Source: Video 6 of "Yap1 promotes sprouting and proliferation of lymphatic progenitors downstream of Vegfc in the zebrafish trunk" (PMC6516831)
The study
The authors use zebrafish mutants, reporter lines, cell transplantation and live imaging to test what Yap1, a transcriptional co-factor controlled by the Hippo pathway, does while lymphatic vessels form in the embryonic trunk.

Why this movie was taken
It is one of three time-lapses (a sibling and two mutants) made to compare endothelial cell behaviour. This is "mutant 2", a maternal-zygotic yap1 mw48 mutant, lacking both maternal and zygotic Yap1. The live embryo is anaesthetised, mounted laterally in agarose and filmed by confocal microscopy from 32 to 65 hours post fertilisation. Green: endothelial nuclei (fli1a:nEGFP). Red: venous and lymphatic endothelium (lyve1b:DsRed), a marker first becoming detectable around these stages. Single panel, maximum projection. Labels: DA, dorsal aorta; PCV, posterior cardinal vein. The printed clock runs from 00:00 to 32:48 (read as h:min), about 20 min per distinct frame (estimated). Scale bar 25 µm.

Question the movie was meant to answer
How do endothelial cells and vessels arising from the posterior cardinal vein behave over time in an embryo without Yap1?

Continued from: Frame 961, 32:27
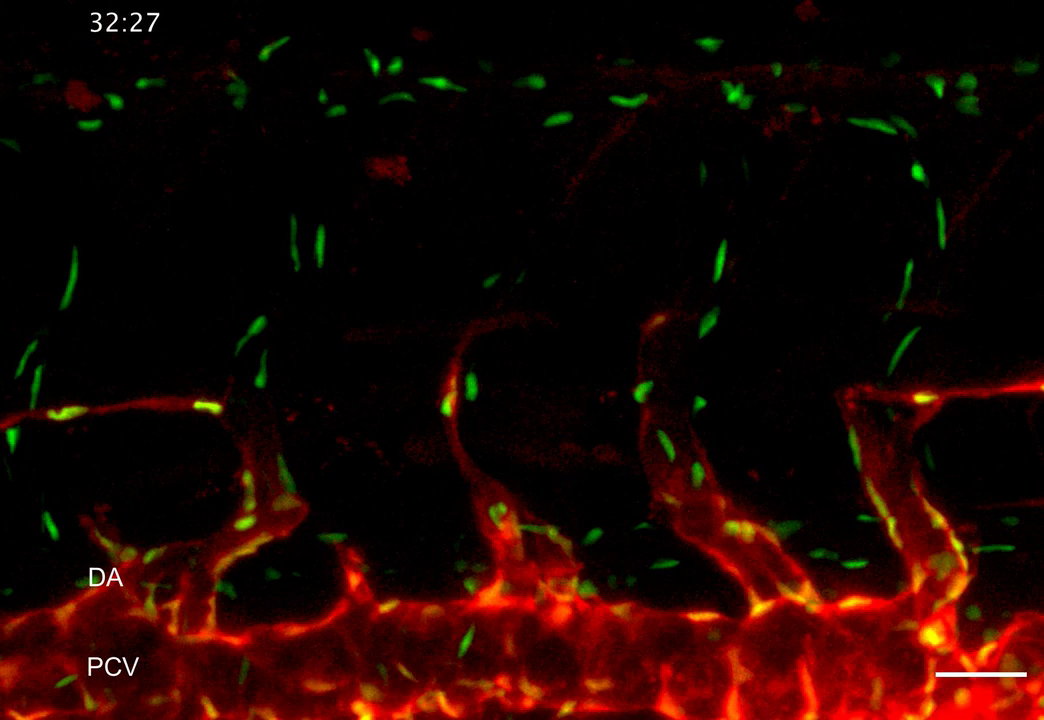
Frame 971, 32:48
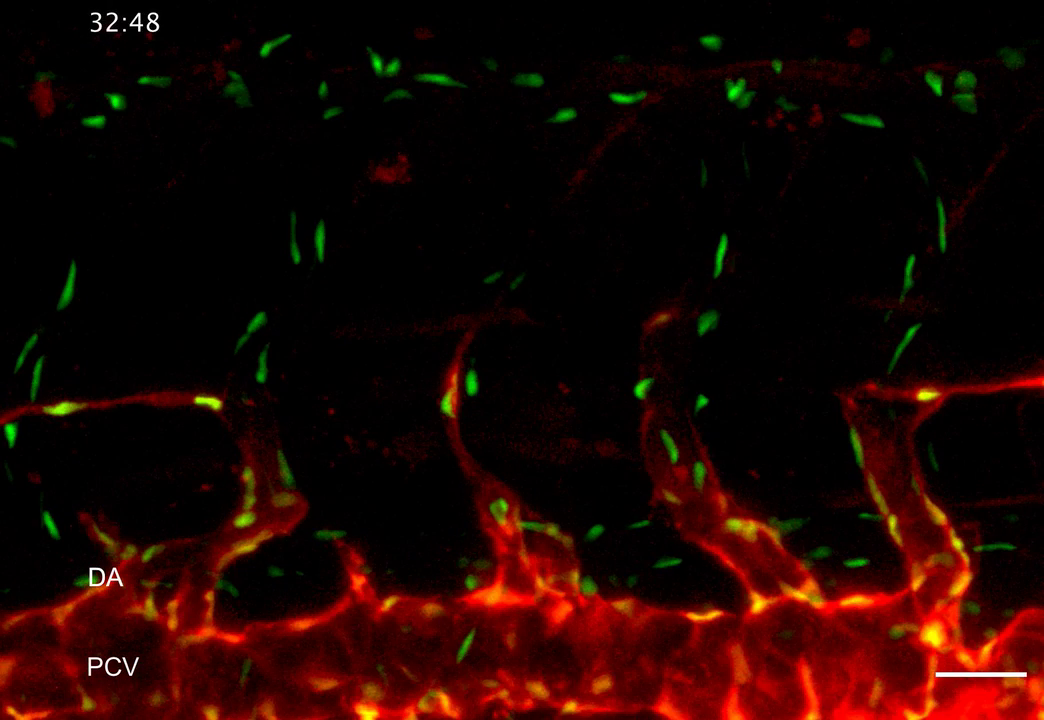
Without Yap1, the venous-derived vessels end the movie essentially where they were 20 minutes earlier, at about 65 hpf. Both mid-trunk parachordal nuclei hold their positions at the horizontal myoseptum, and the bridge from the pair above the wide column remains intact. That column's wall, patchy before, can now be followed up to the parachordal cell at the corner. This supports a link between them, though a small change in focus could do the same and no shared lumen is shown. The suspected daughters in the far column keep their spacing.

In this embryo, venous sprouting, arrival at the myoseptum and migration along it therefore occur without Yap1, but parachordal strands cover only about 40% of the field's length, and two segments in between carry none. In the filmed sibling the strand fills about 90% of the field from roughly 18 h of filming. The clearest difference is thus an incomplete parachordal strand, through too few cells arriving or too little spreading. No cell leaves the myoseptum and no thoracic duct is seen between aorta and vein, but the sibling shows neither by this age, so later migration cannot be judged.

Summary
In wild-type trunks, Vegfc–Flt4 signalling drives secondary sprouts from the cardinal vein; some turn intersegmental arteries into veins, others supply parachordal lymphangioblasts. In this embryo without Yap1, sprouts had left the vein by 00:00. A mid-trunk cell divided as it climbed (05:24–06:05), and one daughter turned along the horizontal myoseptum by 06:45. Its advance was uneven: the nucleus slid back steadily from 10:49 to 12:51, moved forward after 15:33 and stalled about 37 µm from its sister at 18:56. A neighbouring pair spread from 13:51 and bridged to the next segment's cell from 21:58 to the end. Between 30:05 and 30:46 a nucleus, probably one of that pair, travelled about 32 µm along the bridge.

Other sprouts became broad lyve1b-positive columns with elongated nuclei along both walls; flow was not visible. Further divisions were likely in the wide column (20:57), the far column (22:39) and twice in intersegmental vessels (07:06, 26:02). One sprout stayed slender. A star-shaped cell fragmented around 15:53, and one of the mid-trunk cells' two links to the vein parted by 17:55. From about 28:00 the layout was mostly stable.

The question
Without Yap1, cells still leave the vein, divide, reach the myoseptum, migrate along it and bridge segments, so Yap1 is not absolutely required for these steps. The first cells reach the myoseptum at about 7 h here and in the sibling movie. What differs is completeness. In the sibling, parachordal strands fill about 90% of the field from roughly 18 h; here they cover about 40% at 32:48, and two segments in between have none. Mutant 1 has only a short, thin strand along the trunk. Too few arriving cells or poor spreading would fit; one embryo each, with no Prox1 marker, cannot separate them. No cell leaves the myoseptum and no thoracic duct forms, but the same is true of the sibling by this age.

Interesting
1. Intersegmental cells probably divide, and a daughter slides 14–18 µm toward the vein into lyve1b-positive territory (07:26–08:27, 26:23–27:03). In wild-type embryos cells move dorsally in future veins (PMC6737902), so this direction looks arterial, or reflects low flow. Confidence is good for the movement, low for a Yap1 effect. An arterial reporter, red-cell imaging and counts in siblings would test it.

2. Unfilled segments are those where sprouts stay on an intersegmental vessel, as the vein-anchored sprout and far column do. Loss of Yap1 might bias sprouts toward vein or leave too few lymphatic progenitors. Confidence is moderate for the pattern, low for the cause. Prox1 labelling and lineage tracing of each sprout would decide. Persistent links to the vein and columns about 15–20 µm wide are not distinctive: the sibling has both.

3. A venous-derived cell fragments after 15:33, but lyve1b-positive cells also fragment beside sprouts in the sibling at about 11:00. This may be ordinary pruning rather than a survival defect. Confidence is moderate for death, low for a role of Yap1. An endothelial caspase or annexin V reporter scored in both genotypes would test it; mutant cells in wild-type hosts would show whether any excess is cell-autonomous.

